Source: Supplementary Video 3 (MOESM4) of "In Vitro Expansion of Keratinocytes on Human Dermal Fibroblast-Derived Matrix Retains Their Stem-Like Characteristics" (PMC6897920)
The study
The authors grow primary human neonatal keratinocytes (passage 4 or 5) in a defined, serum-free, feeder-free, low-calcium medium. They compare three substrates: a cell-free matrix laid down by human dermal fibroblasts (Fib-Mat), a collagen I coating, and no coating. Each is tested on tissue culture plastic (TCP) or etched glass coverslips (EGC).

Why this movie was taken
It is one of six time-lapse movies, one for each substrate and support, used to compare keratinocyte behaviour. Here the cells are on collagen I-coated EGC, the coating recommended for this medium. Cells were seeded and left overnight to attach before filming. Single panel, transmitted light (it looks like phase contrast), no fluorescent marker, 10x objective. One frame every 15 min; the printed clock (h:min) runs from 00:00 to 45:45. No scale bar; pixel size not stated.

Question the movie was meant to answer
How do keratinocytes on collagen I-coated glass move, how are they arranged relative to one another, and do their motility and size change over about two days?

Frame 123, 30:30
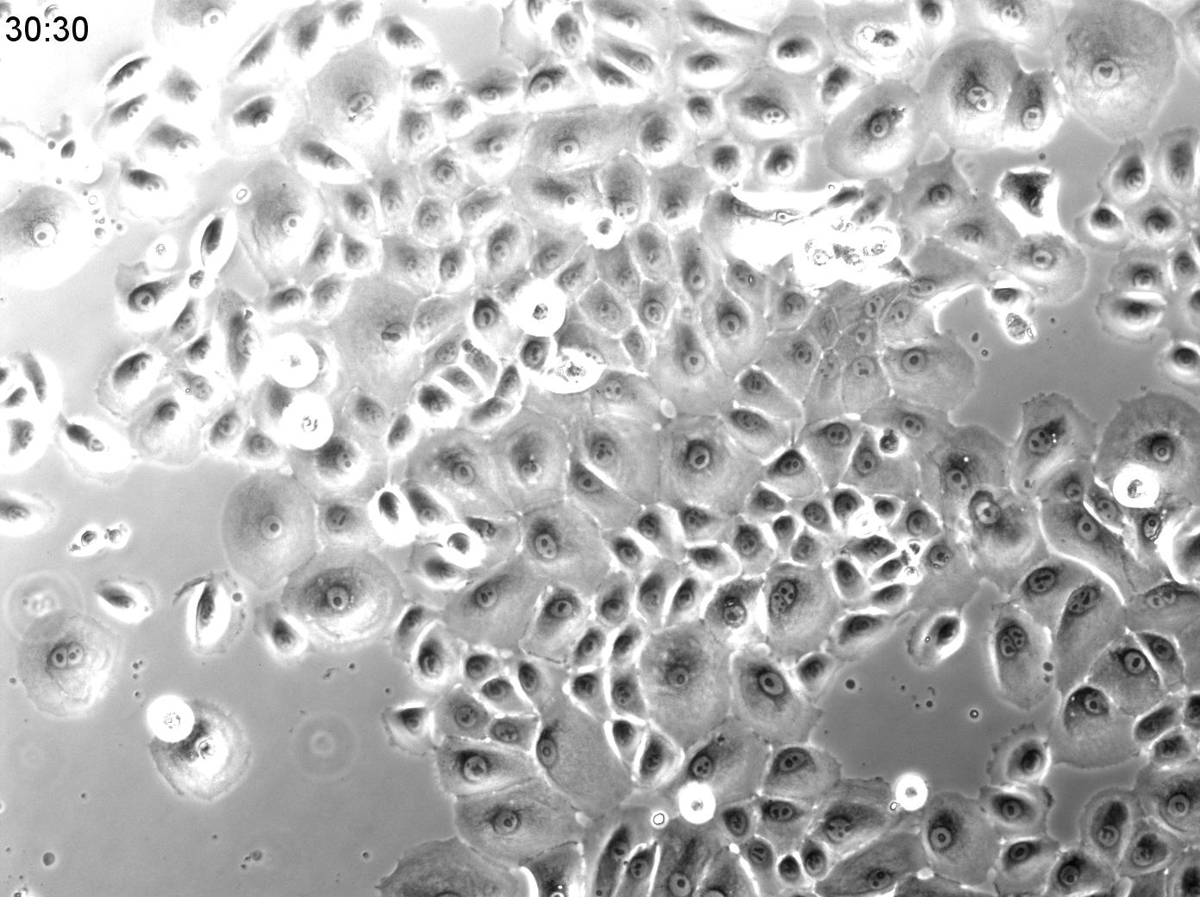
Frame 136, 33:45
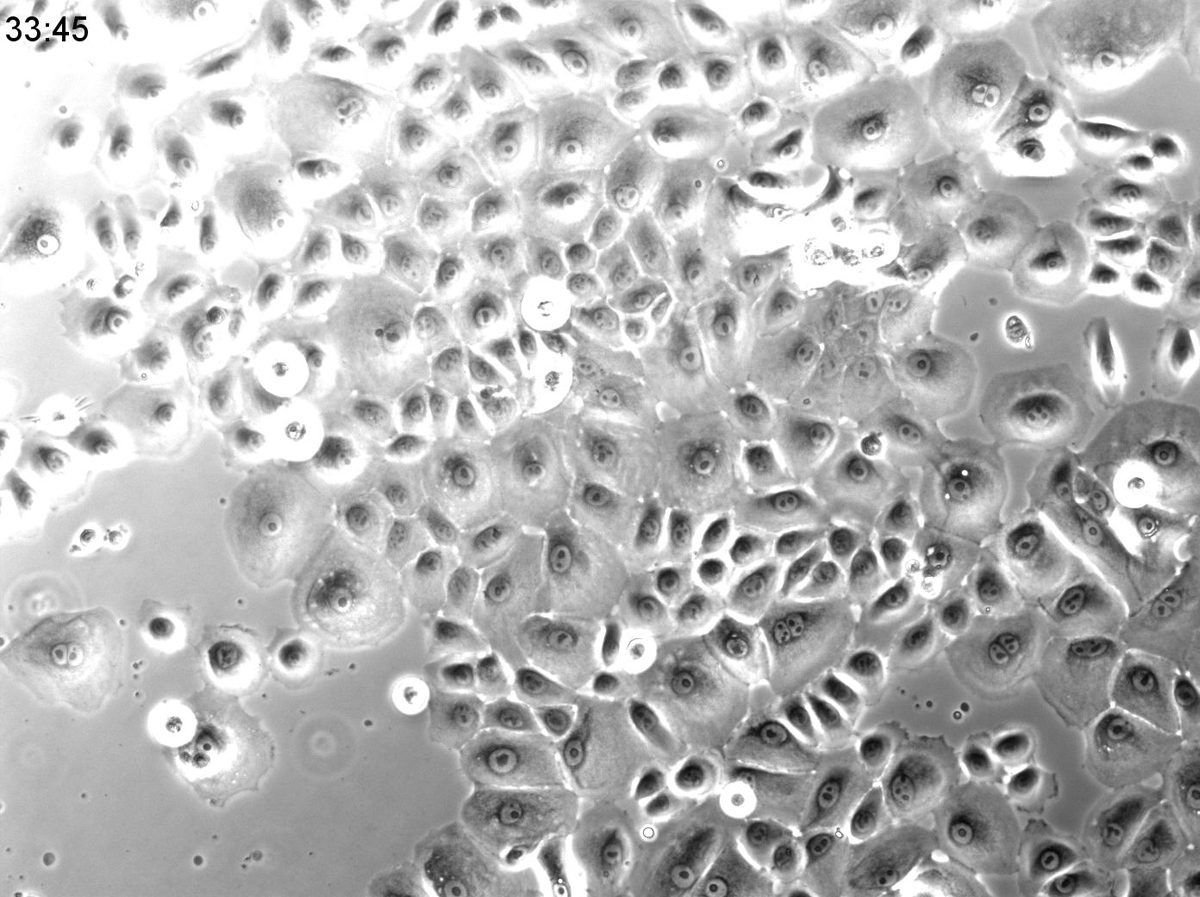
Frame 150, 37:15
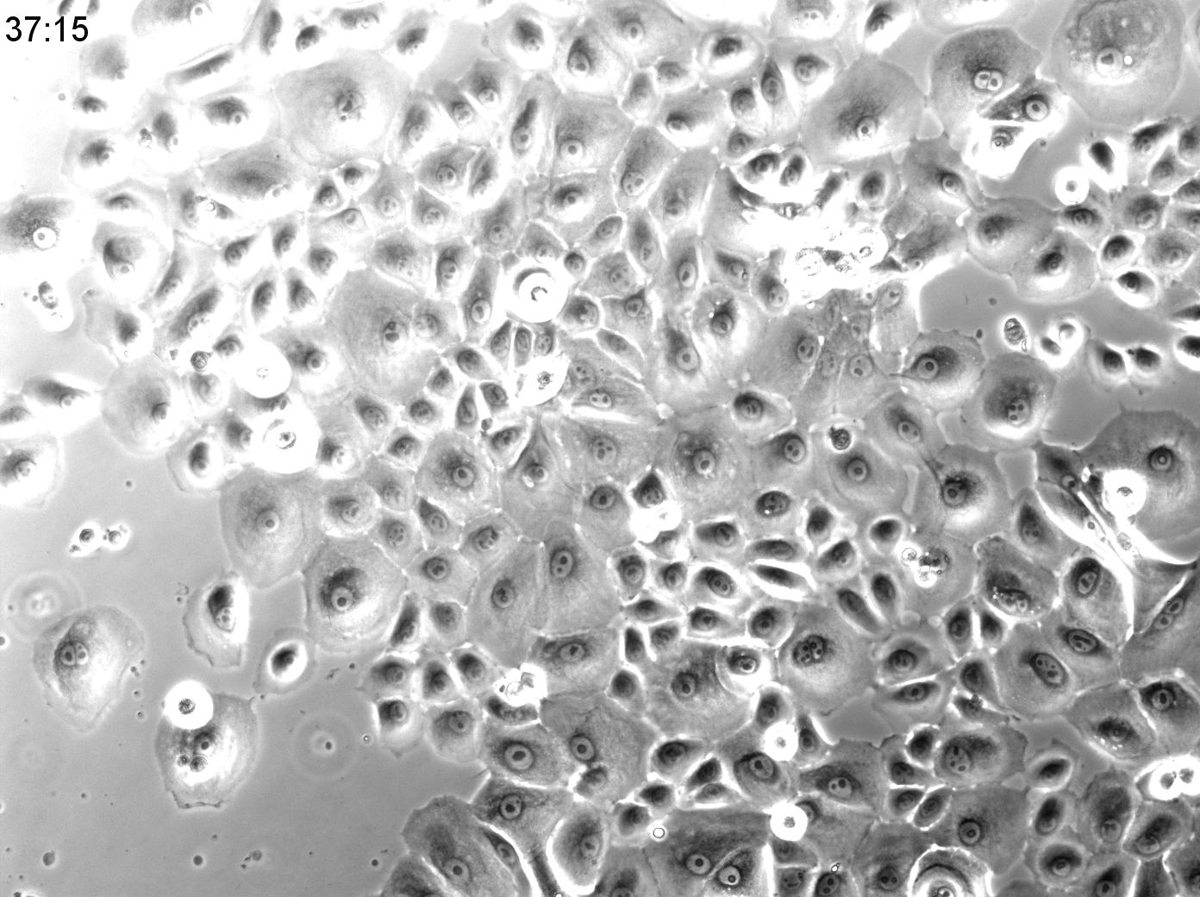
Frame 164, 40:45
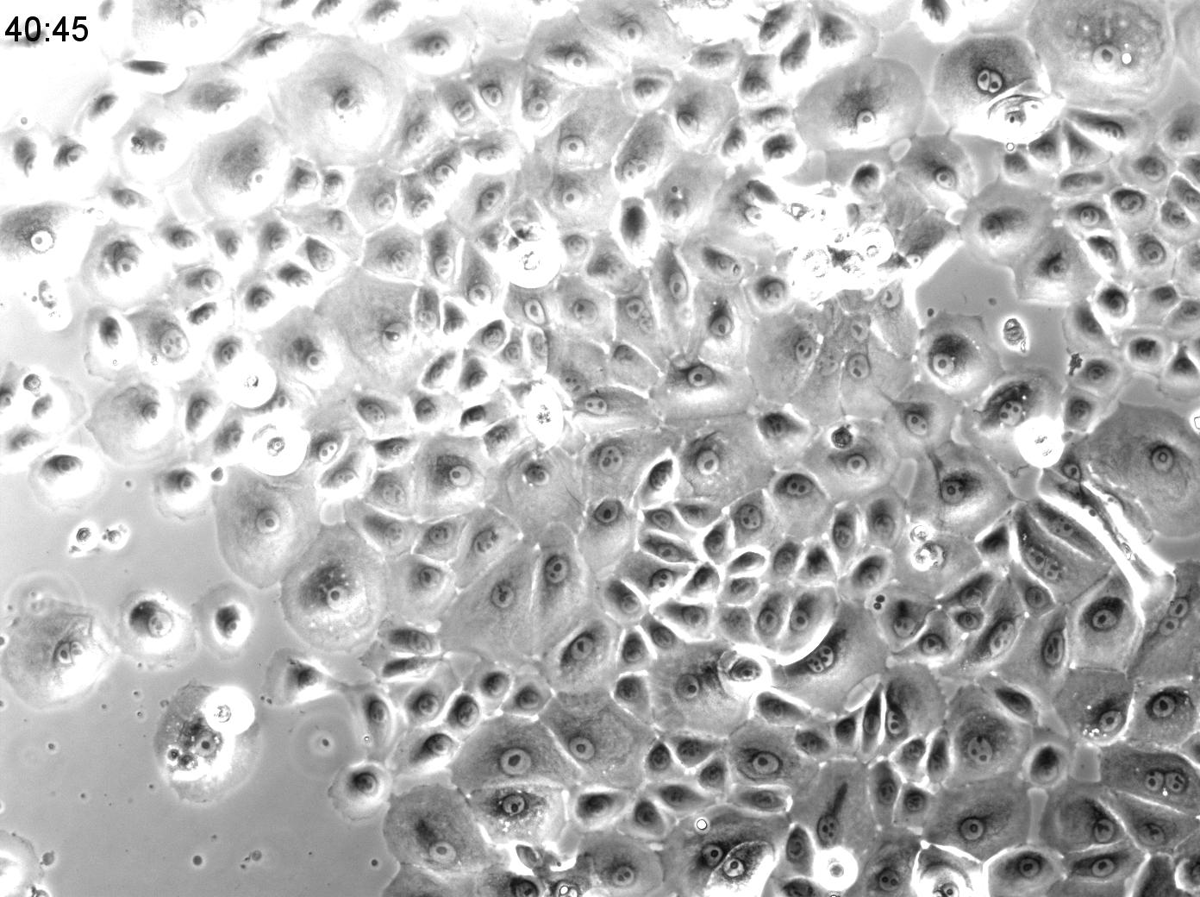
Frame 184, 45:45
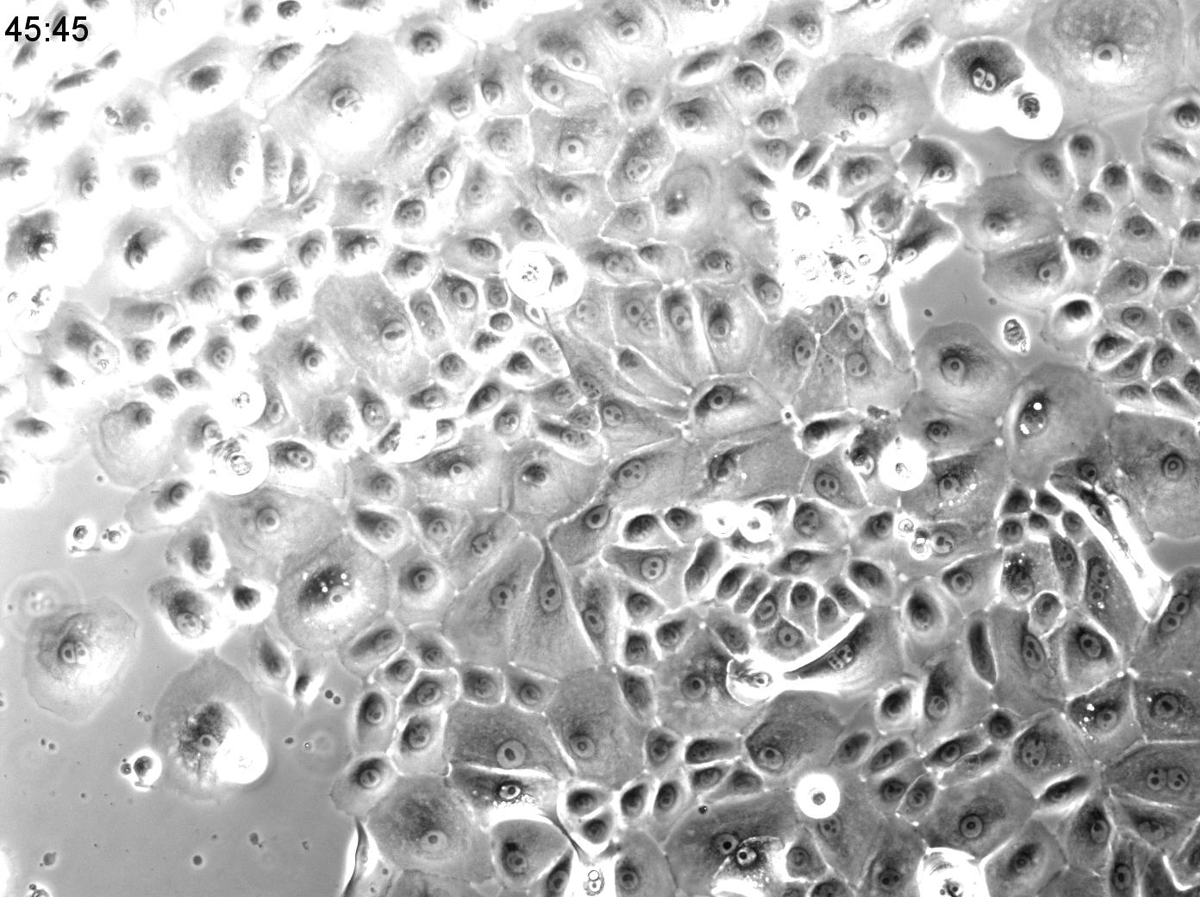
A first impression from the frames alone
A large spread cell enters mitosis, starts to cleave and then appears to regress to one cell with two nuclei. Seen: the cell rounds by 36:45 and is a doublet at 37:15. By 38:15 two nuclei share one outline, with a bright cleft on one side that shrinks to a spot by 40:45, and the cell is still undivided at 45:45. Known: cleavage failure makes tetraploid binucleate cells, and binucleation after incomplete mitosis has been reported for early differentiating human keratinocytes (PMC3004957, cited in the notes). Inference: several large flat cells here show more than one nucleus, so such failures might feed the large-cell class. This is one event and ploidy is not measured.

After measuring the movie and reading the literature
A keratinocyte's division reverses, leaving two nuclei
One flat human skin cell rounds up, begins to split from one side, then relaxes back into what looks like a single flat cell with two nuclei for the last 7.75 hours of filming, a known kind of failed division not mentioned in the parts of the source paper that were read.

What could not be tested comes first: there is no membrane or DNA label, ploidy and differentiation were not measured, and failures were not scored exhaustively against mother size. The claim is about one cell.

That cell, at the right edge of the collagen I glass movie, starts a division that reverses. It is flat with one visible nucleus, rounds at 36:30, is a sphere at 36:45-37:00 and two-lobed at 37:15. A bright wedge enters from below. Its bright area falls from 1311 to 96 pixels in 90 min. By eye a dot remains until about 43:15. Two nuclei stay side by side in one visible outline until 45:45. Drift and repeated frames were checked and do not explain it. Beside this one event, 58 divisions in the movie were scored by eye as complete, which is a triage and gives no rate.

Some results go the other way. The box count between the nuclei rises again after f156, probably from neighbouring borders, which was not tested. A bright border also faded between cells on uncoated glass that later moved apart, so a hidden boundary remains possible. I still put cytokinesis failure at 0.85.

The suggested link to large cells is weaker. The mother's halo, 52 px tall, lies inside the range of 57 measured divisions (median 42, 5-95% 36-54). One other cell, already binucleate, rounds with a halo of 81 and 73 px, above the maximum of 62, and seems to leave a large flat cell with clustered small nuclear bodies. Its neighbours overlap it, and by f64 the nuclear area looks more like one body. No cell was followed through both steps. Across four partly screened movies there was no clear repeat and one possible one, on uncoated plastic.

The Results do not report failed divisions; most of the Discussion and Methods was not read. Figures 4, 5 and 8 were viewed. Figure 8's text says that each E-cadherin-bounded area on collagen I holds one nucleus, so binucleate cells were not noted there, though at another time and calcium level.

The nearest paper opened, PMC7370216, blocks cytokinesis in human keratinocytes and obtains binucleate, larger, differentiating cells. PMC3004957 finds binucleate cells in suprabasal epidermis. What is left as new is a single untreated example watched live: a new case of a known kind, of modest interest. Membrane and DNA reporters with ploidy and involucrin in the same cells would decide the rest.

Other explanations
1. Complete division with a thin or overlapping boundary. For: phase contrast can hide it, the lasting spot could be a midbody, and the uncoated EGC case shows a border fading between cells. Against: no line between the nuclei at f178-184 although other borders are visible; nuclei stay side by side. Likelihood 0.11.
2. Re-fusion after brief complete separation. Possible at 15 min sampling; no full gap is seen. Likelihood 0.03.
3. Artefact, drift or splice: checked, not seen. Below 0.01.
4. Not exclusive: a mother already binucleate, with a nucleus outside the frame. One nucleus seen at f120-146. About 0.10.
5. Causes not separable here: differentiation, phototoxicity, passage 4-5, crowding.

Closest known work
PMC7370216 (opened, passages), nearest: blebbistatin or cytochalasin D in human epidermal keratinocytes gives frequent binucleate cells, 4C/polyploid accumulation, larger size, involucrin and K16. Same: failed cytokinesis, binucleation. Differs: drug-induced, population data. Left as new: one untreated cell watched live while its furrow regresses.
PMC3004957 (opened, passages): binucleate cells in suprabasal human epidermis, attributed to endomitosis in early differentiating cells. Same end state; tissue sections, route not watched. The first reader's citation supports binucleation, not this route.
PMC5355243 (abstract only): asbestos, human bronchial epithelial and mesothelial cells, cytokinesis failure giving binucleate cells with later abnormal mitoses.
PMC5125678 (abstract only): TGFbeta, hepatocytes, binucleation by cytokinesis failure.

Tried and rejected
Brightness-transient detector: hundreds of false hits. First ring detector: no output. Coarser ring detector: recovered the target (0.654) and a known normal division (0.851), and was used; its recall was not measured and the target scored low, so clipped or similar failures may be missed. Uncoated EGC f41: border fades but nuclei later move apart; not counted. Main f170: outcome unclear, counted neither way; collagen TCP f137: two cells form, no failure. Box values after f156 not used as evidence of shrinkage. Tests that could not be run: membrane and DNA labels, ploidy, differentiation markers, blind full scoring of all six movies against mother area.

